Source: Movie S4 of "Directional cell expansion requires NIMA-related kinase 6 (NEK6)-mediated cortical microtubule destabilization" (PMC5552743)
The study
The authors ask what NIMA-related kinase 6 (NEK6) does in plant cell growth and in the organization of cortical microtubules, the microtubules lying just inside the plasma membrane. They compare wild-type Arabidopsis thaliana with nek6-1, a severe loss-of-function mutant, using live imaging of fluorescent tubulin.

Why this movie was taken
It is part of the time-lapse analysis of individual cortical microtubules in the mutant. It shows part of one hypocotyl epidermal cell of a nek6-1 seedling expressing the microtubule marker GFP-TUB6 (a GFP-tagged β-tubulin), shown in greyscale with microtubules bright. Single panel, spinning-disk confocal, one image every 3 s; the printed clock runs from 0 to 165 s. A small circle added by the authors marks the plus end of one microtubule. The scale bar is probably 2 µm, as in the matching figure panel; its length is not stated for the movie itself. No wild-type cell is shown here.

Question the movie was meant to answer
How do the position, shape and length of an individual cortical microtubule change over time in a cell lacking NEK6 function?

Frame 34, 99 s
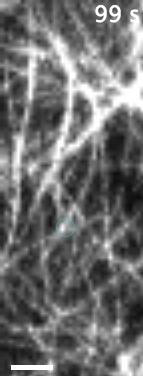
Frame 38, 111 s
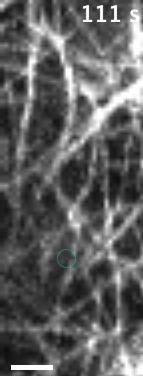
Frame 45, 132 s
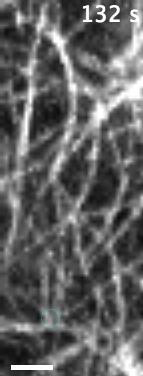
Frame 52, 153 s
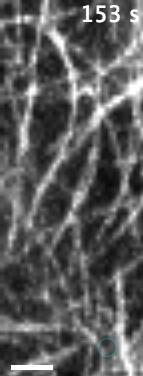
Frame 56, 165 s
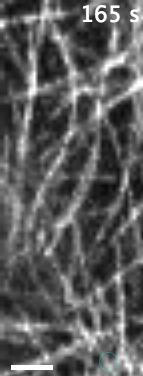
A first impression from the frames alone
A growing cortical microtubule buckles into a lasting S-shape without shrinking. Frames: the shaft is nearly straight at 75-78 s, bows toward the convergence at 90-99 s while the tip is held, then swings out the opposite way beyond the thick bundle at 132-150 s. Its largest offset is about 2.6 µm. At 159-165 s the two opposite curves coexist and no sustained shortening is seen. Established knowledge: membrane attachment normally keeps plant cortical microtubules from moving sideways. Inference: a growing, blocked polymer with few attachments would buckle, with the thick bundle perhaps acting as a pivot. Persistence of such a polymer in nek6-1 is notable if NEK6 normally helps remove distorted microtubules, but there is no wild-type control here.

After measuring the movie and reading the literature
Growing plant microtubule bends into an S shape
In one cell of a plant lacking the NEK6 kinase, one growing microtubule bends sideways into an S while it keeps lengthening, an event that the source paper already draws and describes.

The tests that the mechanism needs cannot be run here. There is no wild-type filament imaged closely enough to compare, no depth data to show membrane detachment, and no actin disruption. What follows is one microtubule in one cell.

Plant cortical microtubules are normally held against the plasma membrane. In this nek6-1 hypocotyl cell the marked, growing microtubule is straight at 75-78 s, bows by 0.2-1.1 µm between 90 and 114 s, partly relaxes to about 0.6 µm at 120-126 s, and then swings out to 2.8 µm by 156 s. The upper shaft curves the other way, making an S. The contour lengthens from 4.5 to 14.2 µm between 78 and 159 s, 7.2 µm/min, within the paper's range for nek6-1. So the observation holds, except that the lasting large bow begins at about 138 s and the earlier one is small and partly reversible.

It is not drift or a focus step: the frame shift is about a tenth of the bow, and the brightness change at 111 s precedes it. The array is crowded, the distal half is faint at 117-135 s, and six traces had to be dropped.

The buckling reading is only partly supported. For it, between 126 and 150 s the contour gains 2.8 µm but the end-to-end distance only 1.6 µm, so excess length appears as the filament grows. Against it, there is almost no excess at 90-99 s, the tip slides along a bundle rather than staying fixed, and a curved neighbour shifts the same way at one level, so pulling or streaming may contribute. Detachment and a pivot at the thick bundle are inferred.

None of this is new. Fig. 3b is this filament, drawn straight, curved and then S-shaped, and the text says nek6-1 microtubules were waved and distorted for long times, citing this movie. The paper also gives the control, in cotyledons: detachment is equally frequent, but detached microtubules in nek6-1 are longer (4.60 against 4.09 µm), stay detached longer (38.7 against 28.4 s) and undergo catastrophe about half as often (0.010 against 0.022 per s). The authors mark other bent microtubules in S3, S5 and S9; I viewed but did not measure them. Wild-type S1 is too coarse.

Nearest other paper opened: PMC4715342, which already describes a weakly anchored Arabidopsis microtubule that swings, stalls and bends, with the same compression argument.

Verdict: real, but already published in the source. Only the contour-versus-chord numbers, for one filament, are added.

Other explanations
(1) Lateral pulling or pushing by streaming, actin or neighbours. For: tip and shaft move sideways together at 135-150 s; by eye in the kymographs one neighbour shifts left by roughly 10 px at y=220 late in the movie, and that neighbour is itself curved. Against: at y=200 the same neighbour moves only a few px while the marked shaft moves about 20, and the left-hand filament is nearly still. No actin or flow control exists. About 25% as the main cause, more as a contributor.
(2) The S is two filaments joined by overlap. For: dense array, faint distal half at 117-135 s, six rejected traces. Against: the swing progresses over 132-156 s and the authors draw one filament at 126 and 147 s. About 10%.
(3) Stage drift or focus change: shift about a tenth of the bow, and the brightness step precedes it. Under 3%.
(4) Separate from the cause: the event is not NEK6-specific. Detachment occurs as often in wild type (Fig. 3d), and wild-type swinging and a bend are shown in PMC4715342. True of bending as such; the paper's genotype difference is in length, duration and fate.

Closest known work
PMC5552743 (source, opened): same movie, same filament, same reading. PMC4715342 (opened at passages) is the nearest other paper: an Arabidopsis cortical microtubule swings on partial detachment, later stalls at another microtubule and bends, presumably from continued polymerization; clasp-1 microtubules cross over more and undergo catastrophe less. Same proposed mechanism; differs in genotype and describes no lasting S. PMC5997327 (opened at passages): untethered endoplasmic microtubules in clasp-1 bend and wave; a different class. PMC13714603 (opened at passages): restates NEK6 removal of aberrant microtubules. PMC4790857 (abstract only): animal-cell microtubules bend by transport toward pinning points, relevant to rival 1. PMC2575154 (CLASP and cortex attachment): tried, not in the open collection. What is left as new: only the contour-versus-chord numbers for one filament.

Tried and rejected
Drift, repeated frames and a focus step rejected as the cause of the large bow. Bulk movement of the whole field rejected by kymographs at seven levels, but local shared movement was not: a neighbour shifts left at y=220. Traces at 117, 135, 147, 153, 162 and 165 s dropped; the contour gain at 138-144 s dropped as evidence because its trace corners along a bundle. First circle positions were noisy and replaced by ring matching, which found no circle at 42 s. Looked for matched buckling in wild-type S1: filaments there also curve, but tips cannot be followed. Needed but impossible here: wild-type filament of equal length, depth or TIRF data, actin disruption, a test of the bundle as pivot.

